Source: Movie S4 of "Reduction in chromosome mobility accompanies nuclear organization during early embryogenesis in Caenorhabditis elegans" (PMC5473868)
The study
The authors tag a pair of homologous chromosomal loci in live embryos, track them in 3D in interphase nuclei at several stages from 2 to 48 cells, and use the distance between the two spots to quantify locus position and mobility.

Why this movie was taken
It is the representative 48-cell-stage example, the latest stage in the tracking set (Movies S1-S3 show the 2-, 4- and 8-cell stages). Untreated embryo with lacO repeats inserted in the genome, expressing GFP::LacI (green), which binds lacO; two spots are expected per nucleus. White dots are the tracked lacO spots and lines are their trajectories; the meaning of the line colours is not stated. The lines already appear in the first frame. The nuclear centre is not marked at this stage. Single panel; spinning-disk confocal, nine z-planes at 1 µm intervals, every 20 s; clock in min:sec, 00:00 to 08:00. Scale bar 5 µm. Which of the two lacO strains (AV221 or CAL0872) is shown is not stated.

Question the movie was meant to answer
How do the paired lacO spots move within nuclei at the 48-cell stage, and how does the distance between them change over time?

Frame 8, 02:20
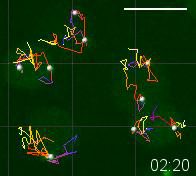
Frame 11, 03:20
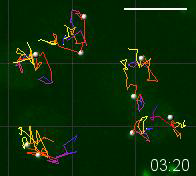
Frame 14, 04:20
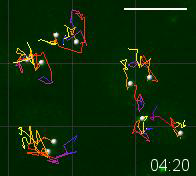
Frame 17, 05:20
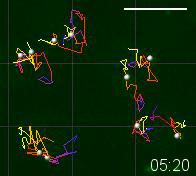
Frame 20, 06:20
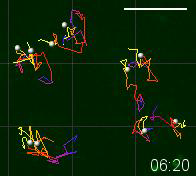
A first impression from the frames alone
Homologues sit almost a full nuclear diameter apart for about six minutes, suggesting both loci are held at opposite sides of the envelope. From 02:20 onward the projected spacing is mostly 3.0-3.6 µm, while the haze of this nucleus measured only about 3.5 µm across at 00:00. A projected distance this close to the diameter requires both loci to be near the rim on opposite sides, unless the nucleus has grown or elongated. The axis swings back and forth by 20-45° while the span stays long. Freely wandering loci should not hold near-maximal separation for most of 17 successive frames. Peripheral anchoring, opposite chromosome territories, or nuclear growth could each explain it. The haze is too bleached to measure the late diameter.

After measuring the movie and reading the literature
Chromosome pair stays near opposite nuclear sides
In one of five tracked nuclei of a 48-cell worm embryo, the two matching chromosome spots stay about 3.2 µm apart for almost six minutes in a nucleus roughly 3.7 µm wide, an individual example of the bias to long distances that the authors already report at this stage.

What could not be tested comes first: the movie has no envelope marker, no z and no usable nuclear outline after about frame 13, so contact with the envelope and any holding mechanism are untested.

The observation holds, in 1 of 5 tracked nuclei. In the lower-right nucleus the two homologous loci are 1.5-2.4 µm apart for the first two minutes, then 2.5-3.5 µm apart (mean 3.16 µm, at least 3.0 µm in 14 of 18 frames) to the end, while the axis swings by about 44° in total. The first reader did not mention how it starts: in one 20-second step both dots jump about 1.5 µm and the axis turns 68°. The dots already lay on roughly opposite sides of the haze centre before that, about 137° apart, and 3D changes this large are rare in the paper's data. Rotation of an already separated pair into the image plane is therefore likely (inference).

The nucleus measures about 3.5 µm across at the start and 3.7 µm at frame 8. The span is then about 85% of the diameter. In frames 8-13 both dots lie at 0.7 of the projected radius or farther out in 6 of 6 frames. That supports a peripheral position in this nucleus. It does not extend to others: the same measure finds both dots at the rim in 2 of 21 frames elsewhere. Dots after about frame 18 have no visible GFP to check against.

Should wandering loci fail to do this? Not at this stage. The paper's mobility curve shows that homologue distance changes little over minutes. In approximate simulations, slow loci near the envelope at independent angles give at least one such nucleus in five in 20-64% of trials for radii 1.85-2.12 µm; uniformly placed loci do so in 0.2-13%. No opposite-pole anchor is needed. Another pair holds about 3.2 µm for 11 frames and then closes to 1.5 µm, and three never reach 3 µm. One 8-cell nucleus also shows a long sustained span.

The source paper already makes the main point: Figs 2 and S3 show an excess of long distances at the 24- and 48-cell stages, and the text infers peripheral positioning. Near-constant homologue distance is reported in Arabidopsis; in fixed C. elegans embryos homologue territories overlap in most nuclei, against a rule of opposite sides. What is left is one nucleus, selected for being extreme. A test would be 3D locus-to-envelope distances and homologue angles across the authors' 48 nuclei.

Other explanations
1) Uniformly random placement plus slow motion, nothing peripheral: about 20%. For: 13% chance in any of five at the paper's mean radius, 30% at radius 2.3 µm; only 2 of 21 frames in the other fitted windows have both dots at the projected rim (13% expected for uniform placement, 46% for a rim shell). Against: this haze gives a radius of about 1.85 µm while measurable, where the chance is 0.2%, and the published population is biased to long distances.

2) Nuclear growth after frame 8 makes the span less extreme: a plausible contributor (about 30%, not exclusive). For: the fitted diameter rises about 7% over frames 1-8 and the 8-cell haze grows strongly in S3. Against: spacing jumps 1.1 µm in one 20 s frame with no change in diameter.

3) For the onset only: rotation bringing an already separated pair into the image plane, rather than the loci moving apart: about 55%. For: both dots jump and the axis turns 68° in one frame; the dots already lay about 137° apart around the haze centre before it; 3D changes this large are rare; the paper warns that nuclei rotate. Against: z unseen, so not tested.

4) Tracking error or swap at frame 8: about 10%. For: the jump is the largest step of the trace and the left halo at frame 8 is weak (3.5 against a control 95th percentile of 8.7). Against: several of frames 9-14 have above-background green under the dots.

5) Specific anchoring of both loci at opposite sides (for example CEC-4 and repeat-array heterochromatin): about 10%, untested. For: H3K9-methylated chromatin can be tethered to the envelope. Against: only 1 of 5 pairs does this to the end of the movie, another lets go after frame 11, the lower-left pair stays at 0.3-1.4 µm, and independent slow rim loci suffice.

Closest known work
PMC5473868 (source, opened): same loci, stage and movie. It reports the long-distance bias and infers periphery at population level; it does not single out this nucleus. This is the nearest; what is left as new is one selected example trace.

PMC4457028 (passages read): Arabidopsis root lacO/LacI homologous loci keep a nearly constant 3D distance during imaging. Same kind of persistence, different organism.

PMC10941459 (passages read): fixed C. elegans embryo chromosome tracing. 32-37% of nuclei show no overlap between homologue territories and the rest do overlap. This fits variable spacing rather than a rule of opposite sides; no live dynamics.

PMC13419420 (preprint, passages read): describes CEC-4 tethering H3K9-methylated heterochromatin to the nuclear periphery in C. elegans embryos; no homologue distances in the passages read.

PMC3598382 (abstract only): tissue-specific promoters seem to have no fixed positions in early embryos and shift during differentiation. PMC2861190 was tried but is not in the open collection.

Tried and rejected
Measuring the late nuclear diameter from averaged frames: haze is lost after about frame 13. Free confined Brownian motion as the null: its long-lag MSCD is 0.87-1.04 µm² against the paper's 0.36, so a tethered model was used instead. That model still misses the curve: its 100 s MSCD (0.27-0.34) is above the 0.21 target, its 20 s value below, and none of the radii matches all three lags; its probabilities are approximate. Projected-rim test on other nuclei: went against a general rim position (2 of 21 frames). Automatic pairing of two white dots in S2 missed one frame and found no centre marker; S1-S3 distances are projected and automatic, as are the other four S4 pairs. Searches gave no live report of homologues held at opposite sides in worm embryos.

